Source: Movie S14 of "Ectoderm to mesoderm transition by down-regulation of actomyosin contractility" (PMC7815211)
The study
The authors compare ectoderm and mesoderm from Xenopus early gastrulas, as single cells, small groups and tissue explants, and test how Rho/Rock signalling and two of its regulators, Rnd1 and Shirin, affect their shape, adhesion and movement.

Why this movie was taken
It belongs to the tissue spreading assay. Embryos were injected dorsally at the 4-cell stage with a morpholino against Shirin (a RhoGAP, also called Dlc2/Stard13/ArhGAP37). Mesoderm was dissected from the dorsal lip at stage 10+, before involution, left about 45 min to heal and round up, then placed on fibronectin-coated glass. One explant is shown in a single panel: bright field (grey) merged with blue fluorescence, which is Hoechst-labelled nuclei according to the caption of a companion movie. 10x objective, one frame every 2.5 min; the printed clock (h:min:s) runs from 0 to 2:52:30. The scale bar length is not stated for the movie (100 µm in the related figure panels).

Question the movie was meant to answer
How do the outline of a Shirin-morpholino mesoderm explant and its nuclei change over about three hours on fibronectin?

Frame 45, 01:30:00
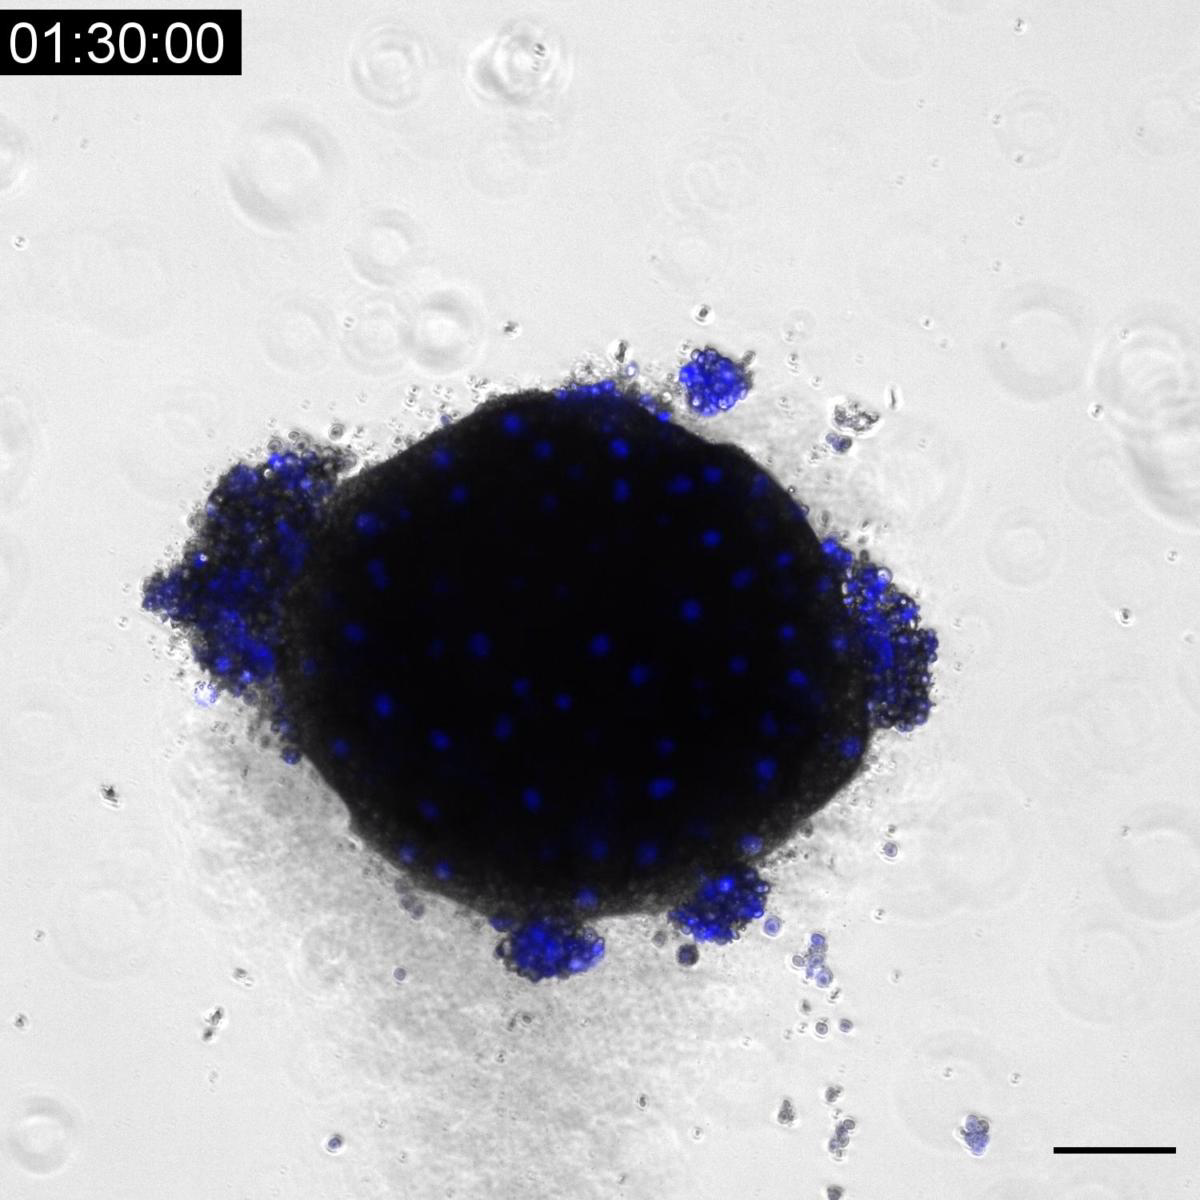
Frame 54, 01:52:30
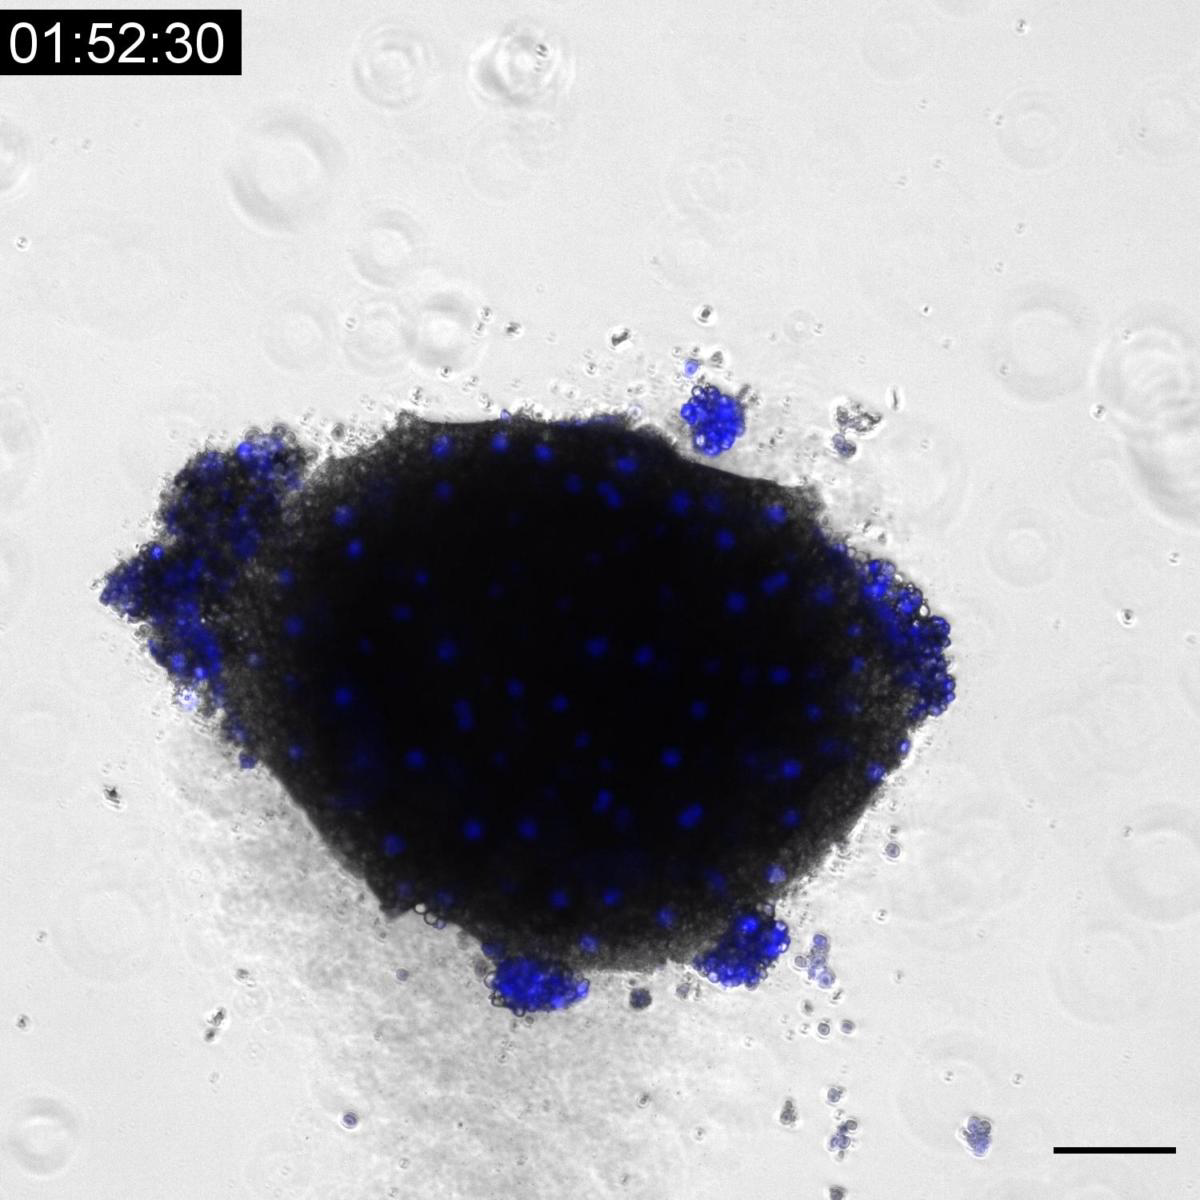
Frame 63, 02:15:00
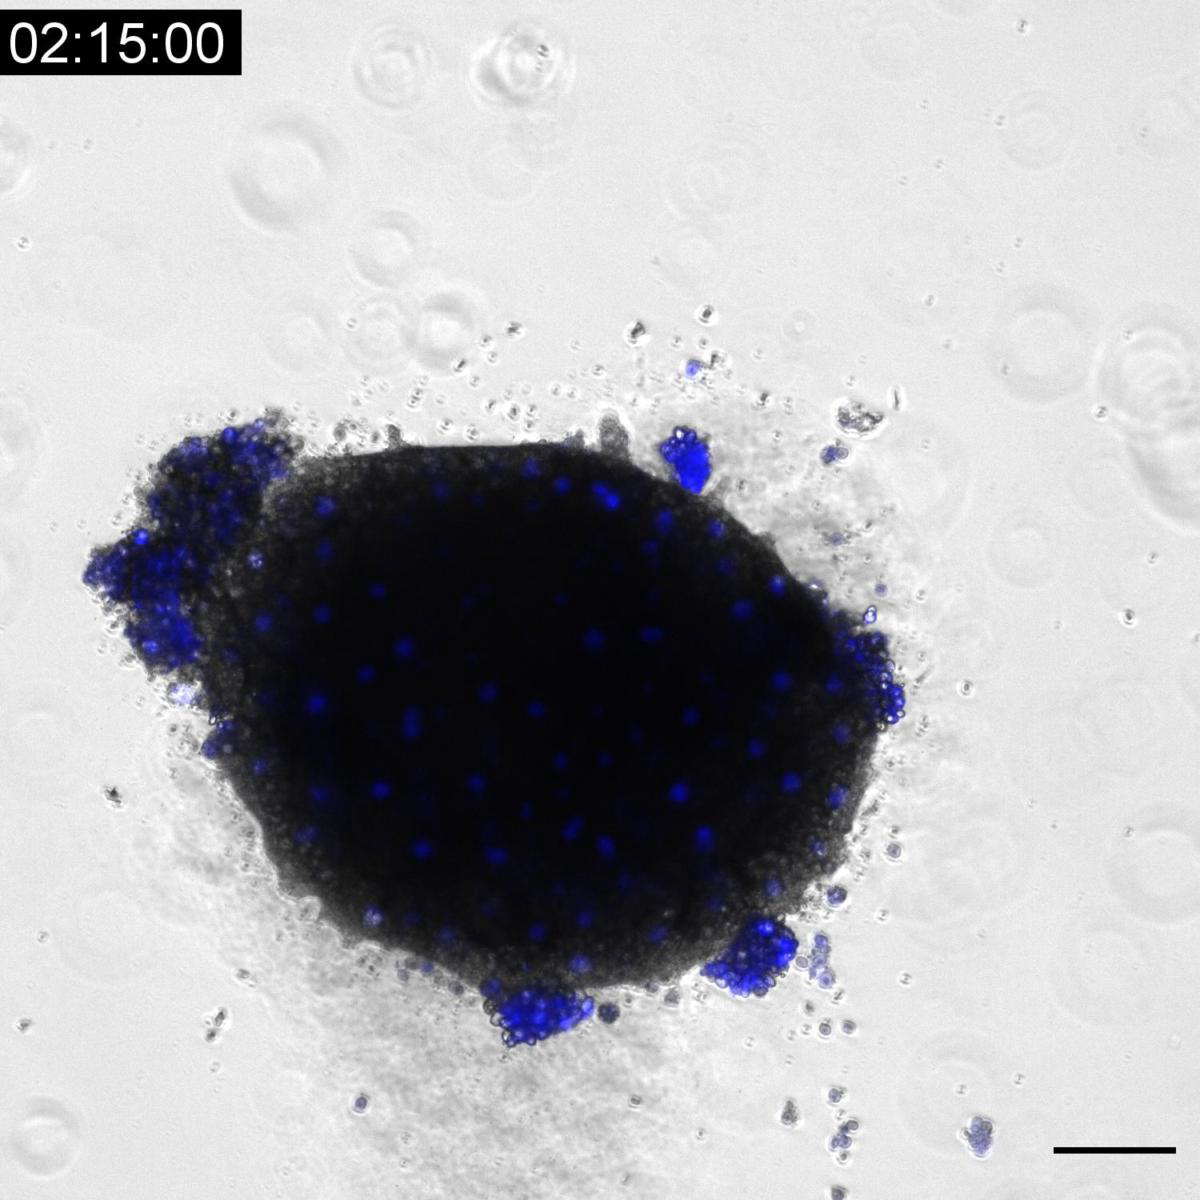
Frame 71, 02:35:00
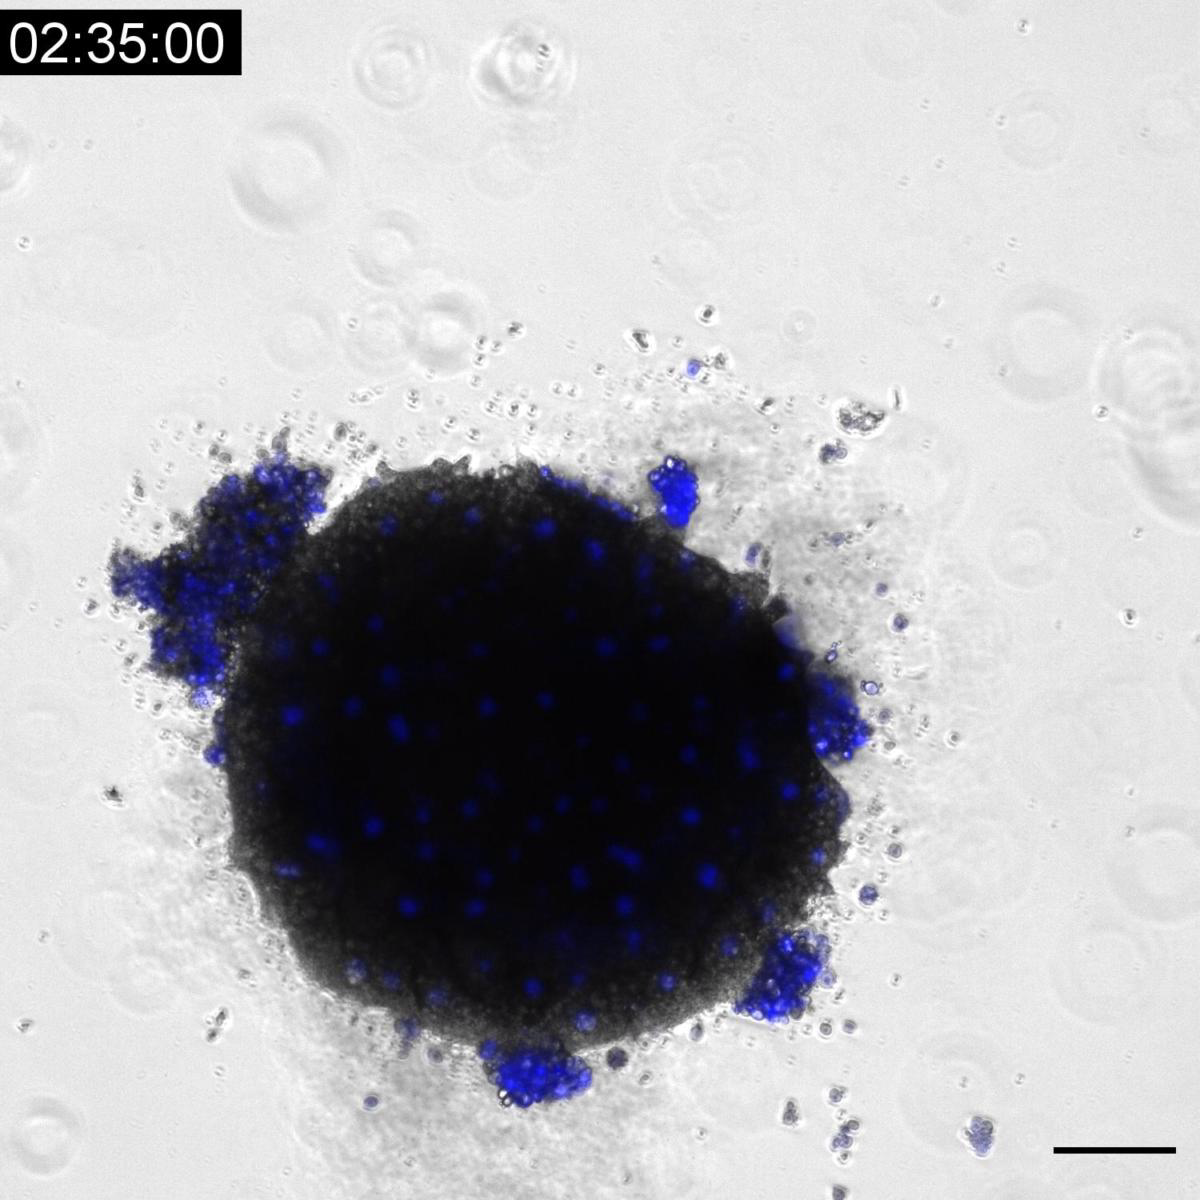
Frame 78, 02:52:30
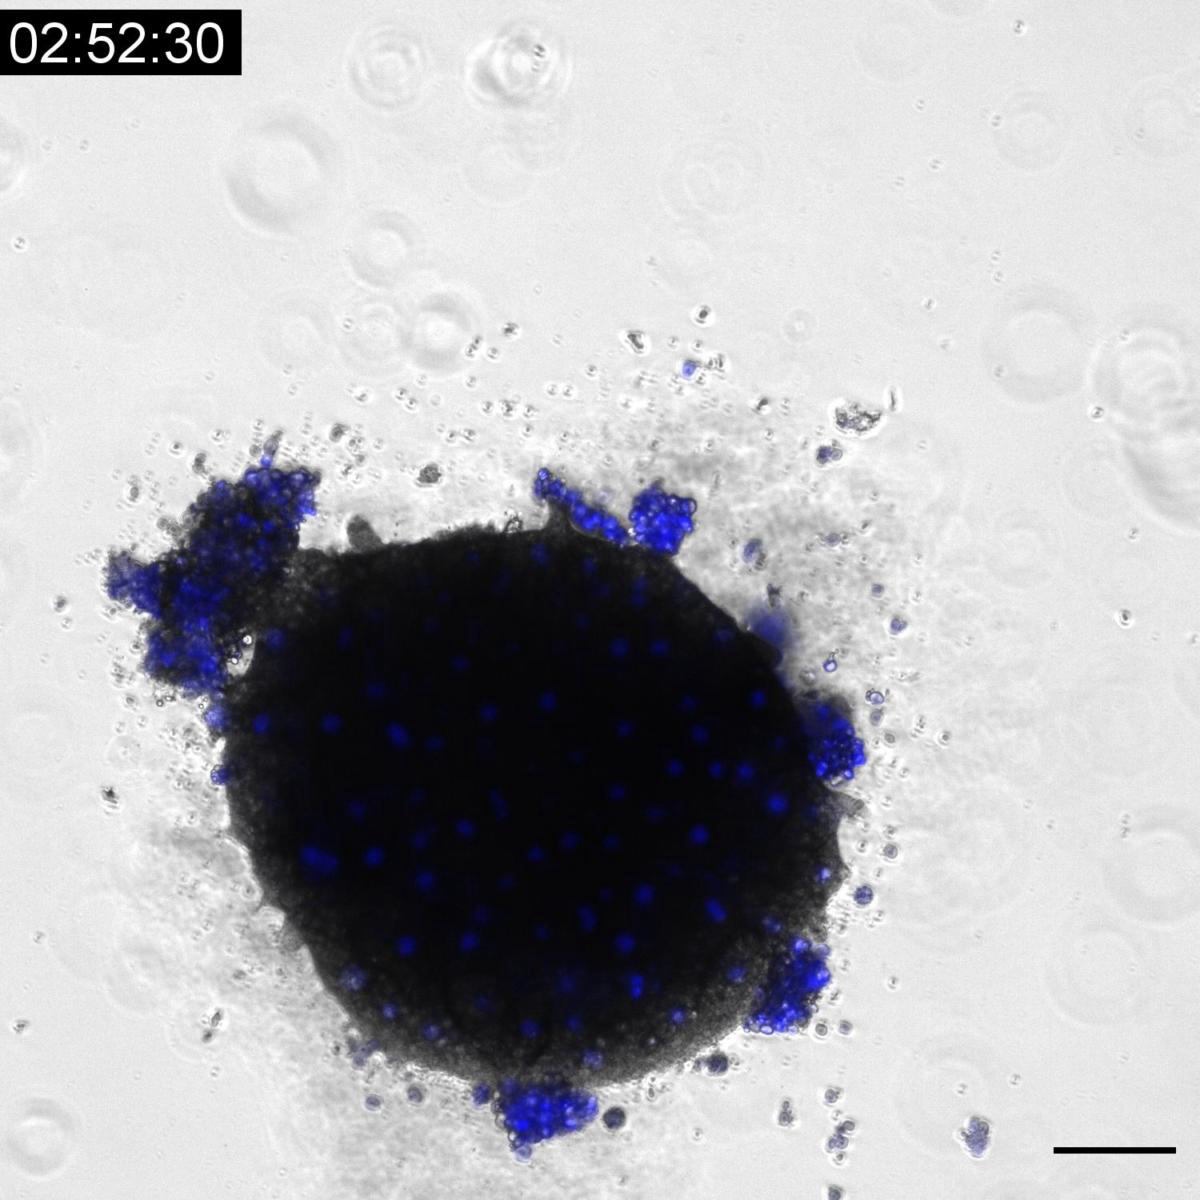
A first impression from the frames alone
Edge failure keeps recurring on one flank, which may be caught in a load-and-fail cycle that moves the tissue. Seen: abrupt recoils on this flank or its shoulder occur around 1:30, 1:47, 2:00, 2:15-2:27, 2:45 and 2:52, often roughly 10-20 min apart. The plume flank mostly advances, with only an occasional recoil such as 2:37. The same shoulder already had a taut straight margin by 0:25-0:45. Inference: each tear may leave fragments that cover the fibronectin or damage edge cells, so the regrown margin adheres poorly and fails again. That local feedback could break symmetry and produce the net drift without any tissue polarity or cue. The notes treat the recoils as separate events and do not propose this memory of place.

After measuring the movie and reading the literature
Explant edge snaps back repeatedly on one side
In one Shirin-depleted and one untreated frog mesoderm explant, the edge on one side repeatedly snaps back while the opposite side creeps forward; why that side is the weak one was not tested.

What is not shown comes first. Tension, adhesion and dissection orientation were not measured, and edge lifetime on torn versus fresh ground was not compared. The cause of the weak side is therefore open, and the locked pattern is counted in two explants only.

The observation holds. In the Shirin-morpholino explant, 8 of 13 late retreats lie on the right and upper-right flank (1:20 to 2:52:30, 26-66 px deep), 4 beside the largest cluster, where segmentation is unreliable, and 1 on the plume side. The reader's 2:45 event was not detected. The bottom margin advances about 5 px per frame. Stage shift is only a few pixels, and the recoils are plain by eye.

Load and release is mostly supported. Nuclei near the flank moved inward in 6 of 7 recoil intervals and outward in 18 of 28 others. The deepest recoil is the exception, with nuclei moving 1.4 px outward. Recoils do not do most of the moving: 36 of 134 px of leading-side and 18 of 58 px of mid-body nuclear motion fall in them. The outline also shifts more than the nuclei, so edge turnover contributes.

Shirin loss is not required. In one untreated explant all 10 events from 1:45 lie on the right-hand side and the outline drifts left. The Rnd1-morpholino explant is unclear: 4 of 5 late events share a gap-ridden sector (p=0.16), with little drift. Ectoderm, Rnd1-ectoderm and Rock-inhibited mesoderm show 0-2 events each.

Torn ground is not enough to make an edge fail again. Of 21 re-covered patches, 7 held to the end for 48-122 min, 3 lasted 60-110 min, 3 were censored and 8 were lost within 12.5 min. The control's left side tore early and then became the leading edge. The eight fast losses fit a weak trailing side, but also fit a memory restricted to that side. In the Shirin movie 6 of 7 flank tears were hardly regained, so it barely tests the idea.

I prefer contractile stick-slip with an unknown origin of the weak side, about 65%.

The source paper, the only one I opened, reports the retractions, blames internal tension, states that Y27632 abolishes them and that they persist after Shirin knockdown. S8D Fig marks this same flank; Fig 9 and S7 Fig show the control and a sawtooth trace. I found no mention of one-sidedness or drift in the parts read. What remains new is modest: late failure on the trailing side of a drifting outline, in 2 of 3 uninhibited mesoderm explants.

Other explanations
1. Torn ground as memory of place (reader's version), about 15%. Deciding test (torn versus fresh ground lifetimes at equal age) not run. Tally of 21 patches re-covered to 70% in three movies: 7 held 48-122 min to the end (2 control, 5 Rnd1MO); 3 control patches held 60-110 min before loss; 3 were censored after 5-12 min; 8 were lost within 2.5-12.5 min (5 control, 1 Rnd1MO, 2 ShiMO).
For: those 8, mostly on flanks that were retreating; in ShiMO both uncensored patches were lost (5 and 12.5 min).
Against: torn ground is not sufficient, since 10 of 21 patches lasted 48 min or more, and the control's left side, torn at 42.5, 70 and 77.5 min, became its leading edge. In ShiMO 6 of 7 flank tears up to 145 min were never regained beyond 10-25%, so little regrown margin existed to fail.
2. Pre-existing polarity or a thick or damaged dissected side, about 25% (can act together with stick-slip). For: ShiMO upper-right shoulder already straight at 0:25-0:45 in the stills. Against: control tears moved from top and left to the right at 105 min. Not testable here.
3. Anchoring by clusters or by the plume, about 10%. Against: control drifts with few clusters. Not excluded for ShiMO.
4. Drift, focus or segmentation: under 3% for the 8 flank recoils; likely for part of the 142-164 deg events.

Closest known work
Nearest and only paper opened: PMC7815211 (source). Same: repeated retractions in control and Shirin-MO mesoderm, the same flank arrowed, attributed to internal tension. Left as new: in 2 explants the late retractions cluster on one flank while the outline drifts the other way, and torn ground is often re-covered and held.
Found, opening text only, not opened: PMC11285874 (aggregate spreading on micropatterns), PMC11360141 (Xenopus mesendoderm migration model), PMC12442610 (active wetting of spheroids), PMC12822358 (neural crest clusters, rear contractility under a chemoattractant).
From memory, not found by search and so untested: spontaneously migrating 'running' aggregates on fibronectin, and active dewetting of epithelia.

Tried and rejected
Phase correlation on nearly featureless background gave false shifts (19 ring crops); debris patches used instead. First segmentation returned nothing; redone at half resolution. Nearest-neighbour tracking capped at 22 px; replaced by block matching with a planted-shift control. A regular period is not supported. 'Torn ground always fails sooner' is rejected as sufficient; the narrower version for trailing flanks stays untested. My first draft called the Rnd1MO tears scattered; the late ones are not, so this was corrected.

